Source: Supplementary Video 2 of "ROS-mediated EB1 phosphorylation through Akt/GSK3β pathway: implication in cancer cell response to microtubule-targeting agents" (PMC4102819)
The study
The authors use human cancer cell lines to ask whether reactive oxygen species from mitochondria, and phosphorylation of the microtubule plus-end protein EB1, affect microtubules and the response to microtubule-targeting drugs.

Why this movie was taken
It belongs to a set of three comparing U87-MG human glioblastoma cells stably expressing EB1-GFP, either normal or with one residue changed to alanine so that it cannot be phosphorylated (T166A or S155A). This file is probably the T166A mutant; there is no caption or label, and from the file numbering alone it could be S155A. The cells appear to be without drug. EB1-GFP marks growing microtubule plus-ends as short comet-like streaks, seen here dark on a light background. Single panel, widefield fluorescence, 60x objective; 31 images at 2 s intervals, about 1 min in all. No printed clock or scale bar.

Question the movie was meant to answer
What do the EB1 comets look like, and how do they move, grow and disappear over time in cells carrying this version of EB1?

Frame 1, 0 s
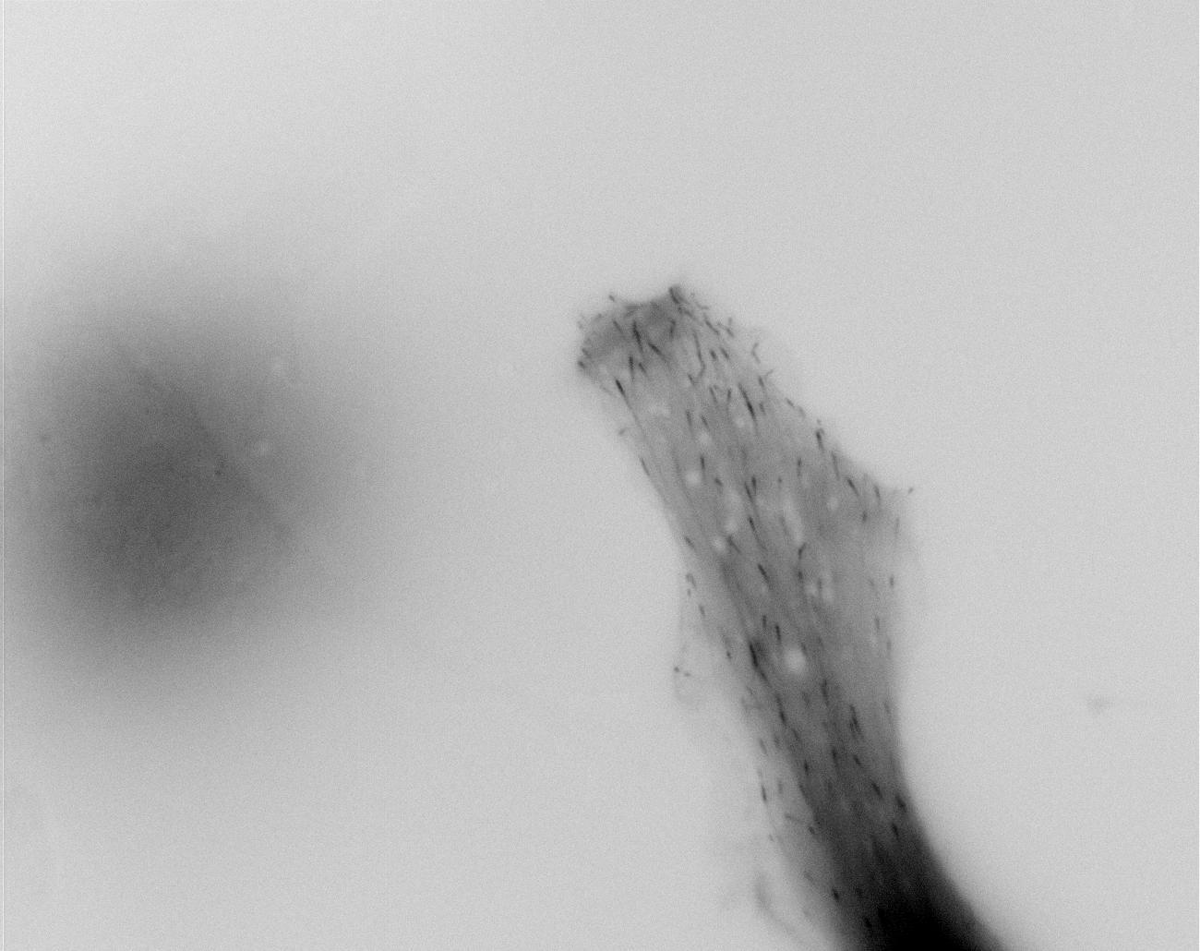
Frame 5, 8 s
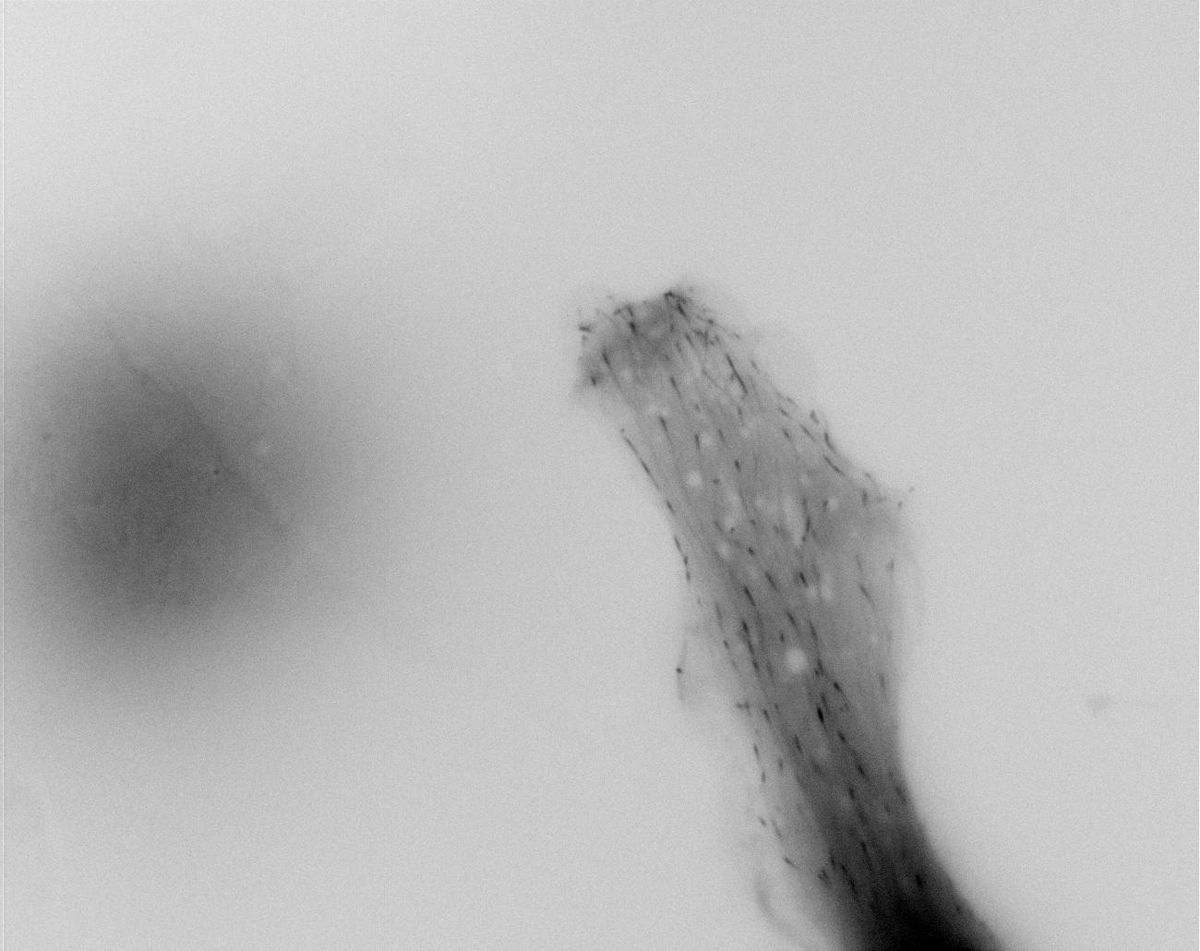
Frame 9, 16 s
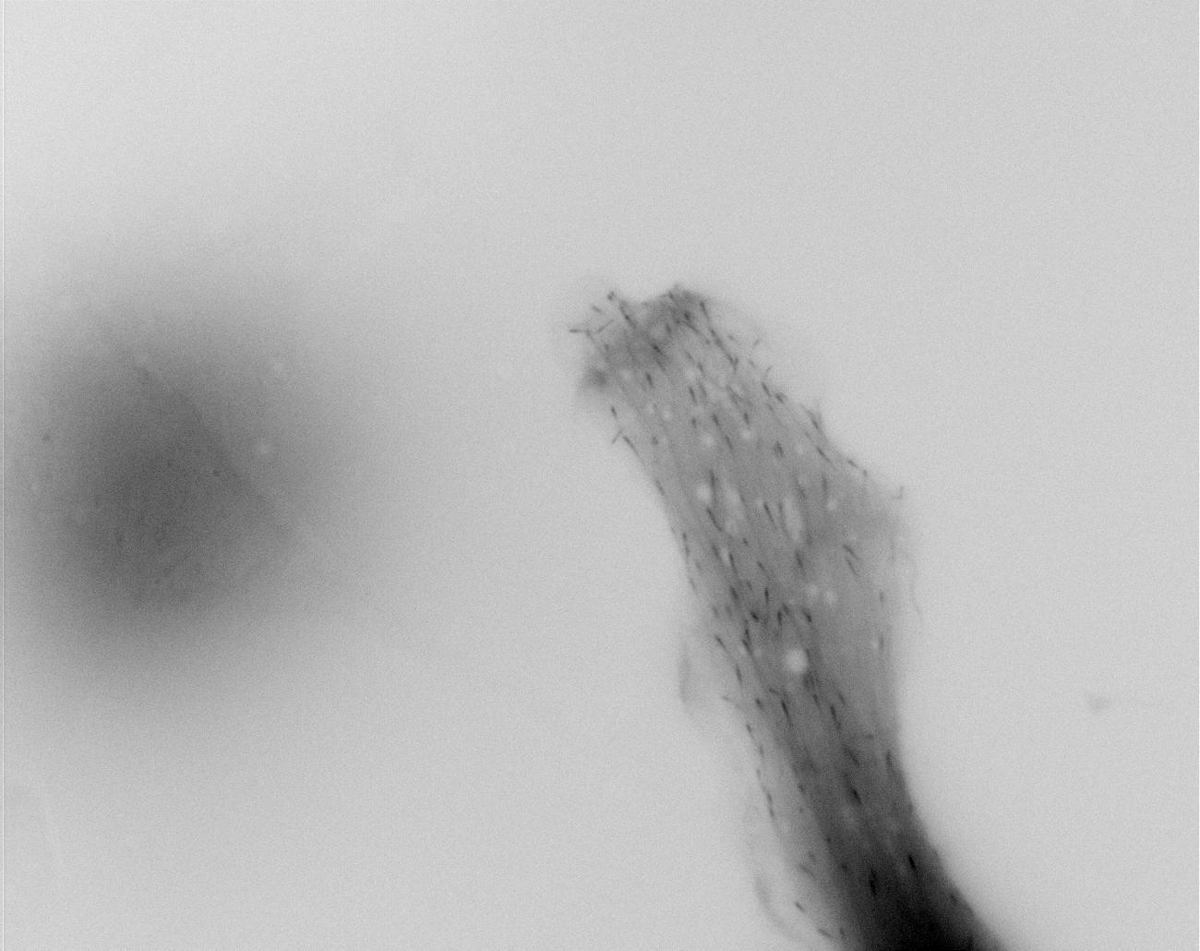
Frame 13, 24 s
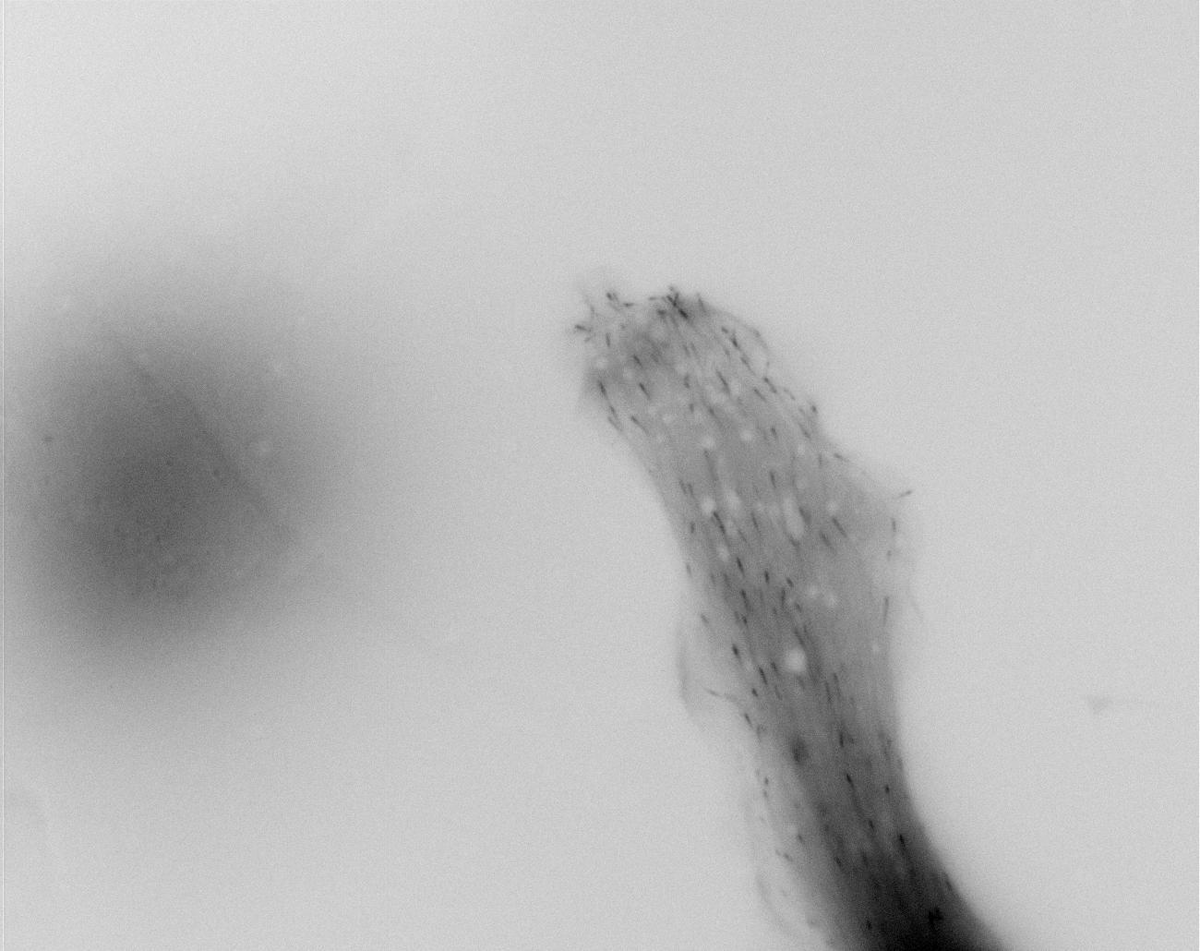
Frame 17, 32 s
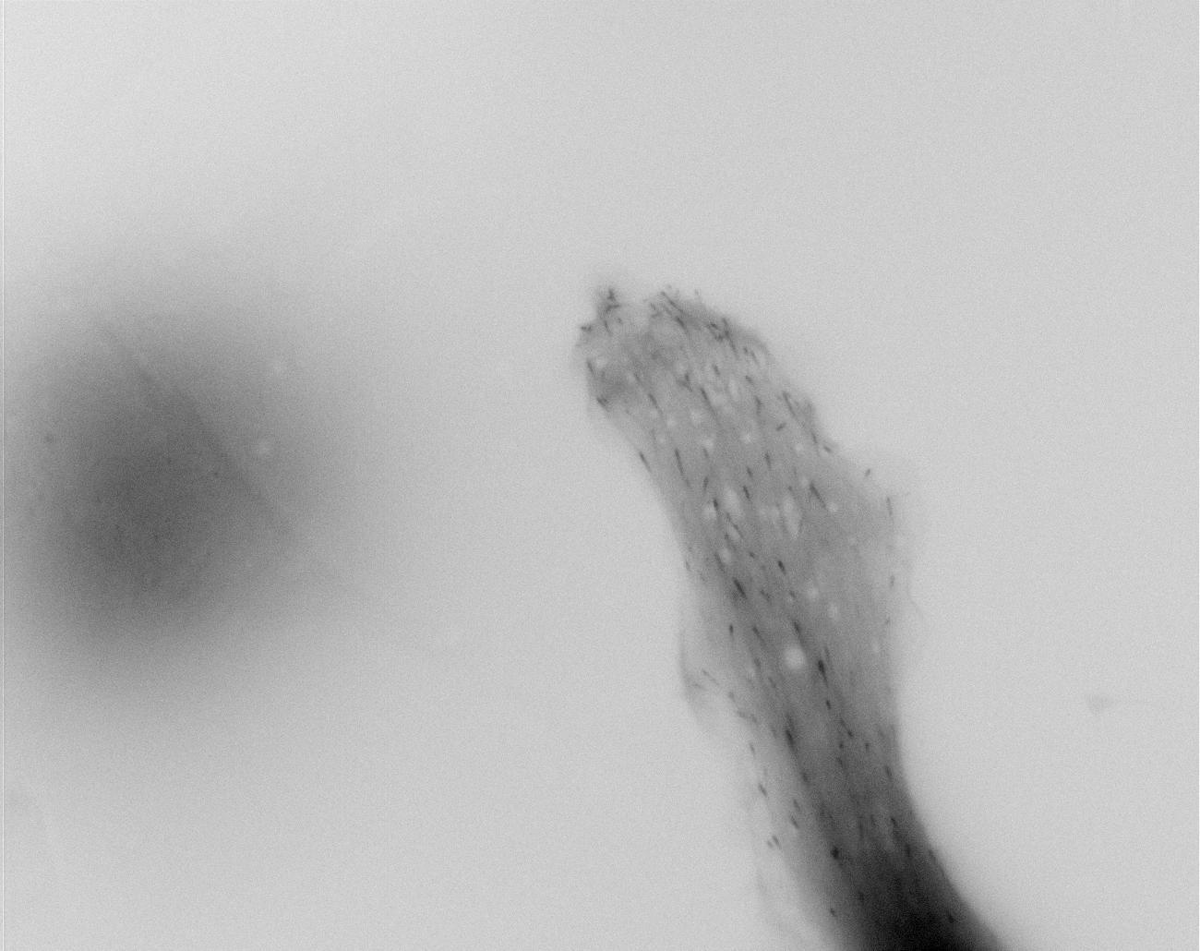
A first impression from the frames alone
Two smooth, nearly comet-free domes form one after the other on the same flank, the second appearing as the first withdraws. Frames: a faint dome of diffuse EB1-GFP spreads behind the distal edge until about 14 s. From 16 s a curved rim appears there and moves inward, and by 28-32 s the zone is thicker and holds comets. From about 26 s a second dome swells at the shoulder and is still spreading at 60 s with very few comets. The notes describe each dome but not the hand-over. Inference: a shared cause such as pressure, contractility or membrane reserve may link withdrawal at one site to protrusion at the next, or a protrusive wave may travel along the flank. Microtubules seem to enter only after the protrusion folds back. With two events, chance is a real alternative.

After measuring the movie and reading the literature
Ordinary thin sheets along a glioma cell edge
Two thin, microtubule-poor sheets do bulge from the same side of one tumour cell, but the first blurs in place instead of withdrawing, and one pair of events cannot show that either influences the other.

Tests needed to name these structures and link them (F-actin or membrane label, z-stack, many event pairs) cannot be run on this file. What can be measured is one cell with two domes and one ordered pair.

Both domes are real: faint sheets of diffuse EB1-GFP with crisp moving margins on a steady background. Dome A advances at about 1.35 px/s from 0 to 16 s; dome B starts at about 24 s at the shoulder and advances at about 1.3 px/s to the end. Comets are nearly absent: none in A at 8-14 s where about 4.6 would be expected, and 0-2 per frame in B against about 9.6.

The first dome does not withdraw. Its signal keeps rising after 16 s, from 5.3 to 8.3 at 50 s, while its edge gradient falls from about 0.7 to 0.3. Lifting out of focus would give this, but that is inference. The inward rim lies mainly in an adjoining sector towards the tip, which folds at about 16-34 s. Comets there advance about 17 px as the rim meets them and then move back with it; in sector A none passes the original margin.

For a hand-over: B's onset overlaps that folding, and edge velocities are anticorrelated between A and B (-0.61, or -0.80 with a second contour) and between tip and B until 42 s (-0.59). Against it: 13% of same-separation pairs on this cell are at least as negative, the tip sector sends out a new crisp sheet at 44-60 s while B is still advancing, and no separate crest crosses the gap from A to B.

One of two other movies has two further comet-poor sheets. There too one declines before another grows, but on apparently different cells, so such order can arise without a shared flank. The declining sheet shows no loss of edge sharpness, so lift-off is clear in dome A only, with late blur in B.

Best reading: ordinary lamellipodia, some blurring or folding like ruffles, with no demonstrated coupling. Blebs are less likely but not excluded. The construct is unlabelled, so nothing can be said about the EB1 mutation. The paper uses these movies for comet dynamics only; Figures 2, 3 and 4 and the supplement text and page 2 show no edge motion. Transient lamellipodia appearing and retracting at several sites are known (PMC3914813), as are retracting ruffles (PMC12752515). Nothing is left as new beyond another cell.

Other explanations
1. Coupled hand-over by pressure, membrane reserve or contractility (about 14%). For: B's onset (24-36 s) overlaps folding of the tip-side sector (16-34 s); anticorrelation above. Against: dome A keeps its signal; tip sector and B later protrude together; 1 pair.
2. Protrusive wave travelling from A to B (about 7%). For: a slanted crest moves round the distal tip (arc 440 to 520 px, 12-42 s) and the gap's edge rises slowly (17 to 40 px). Against: no separate peak crosses the gap, and the tip crest does not reach B.
3. Blebs (about 12%). For: smooth, rounded, comet-poor. Against: low flat signal, steady advance for about 35 s, rim and fold. No membrane label, so not excluded.
4. Upper cell surface out of focus, or display artefact (under 5% for the first appearance). Against: crisp moving edges on steady background. Late dome A is blurred, so its apparent withdrawal is partly a focus effect; that it lifts off is inferred.
5. EB1-mutant effect: cannot be judged; files unlabelled, one cell here, and similar sheets in other2.

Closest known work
Nearest: PMC3914813 (opened), 'Formation of Transient Lamellipodia': protrusions repeatedly appear and retract in all directions; lateral bulges and travelling waves reviewed and modelled. Same: transient neighbouring protrusions without external cue. Differs: model and review, no EB1 or glioma. Left as new: nothing beyond another cell line.
PMC12752515 (opened): extension and retraction of lamellipodial ruffles in MDA-MB-231, with Rap2 on retracting ruffles; no site-to-site coupling.
PMC4766498 (opened): Rho GTPases during stimulated protrusion and retraction in fibroblasts.
PMC8266394 (opened): adhesion signalling and ruffling; background.
PMC3404095 (abstract only): microtubule growth in Rac1-driven lamellipodia.
PMC7380942 (abstract only): Rac/Rho oscillations at the leading edge.
That microtubules are sparse in fresh lamellipodia is established knowledge, not tested in a paper opened here.

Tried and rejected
Drift, repeated frames, background change: rejected as causes. Fixed-threshold edge alone makes A seem to keep advancing; the sharpness measure shows blur, so not counted as protrusion. My earlier claim that the other2 sheet repeats A's blur-and-fold sequence was tested by edge gradient and failed; withdrawn. A dark rim is visible there at about 24-44 s but not quantified. Anticorrelation as evidence for coupling: within the spread of other pairs. Comet tracking for scale gave only 26 tracks and the displacement histogram peaked on slow spots, so um speeds are nominal.

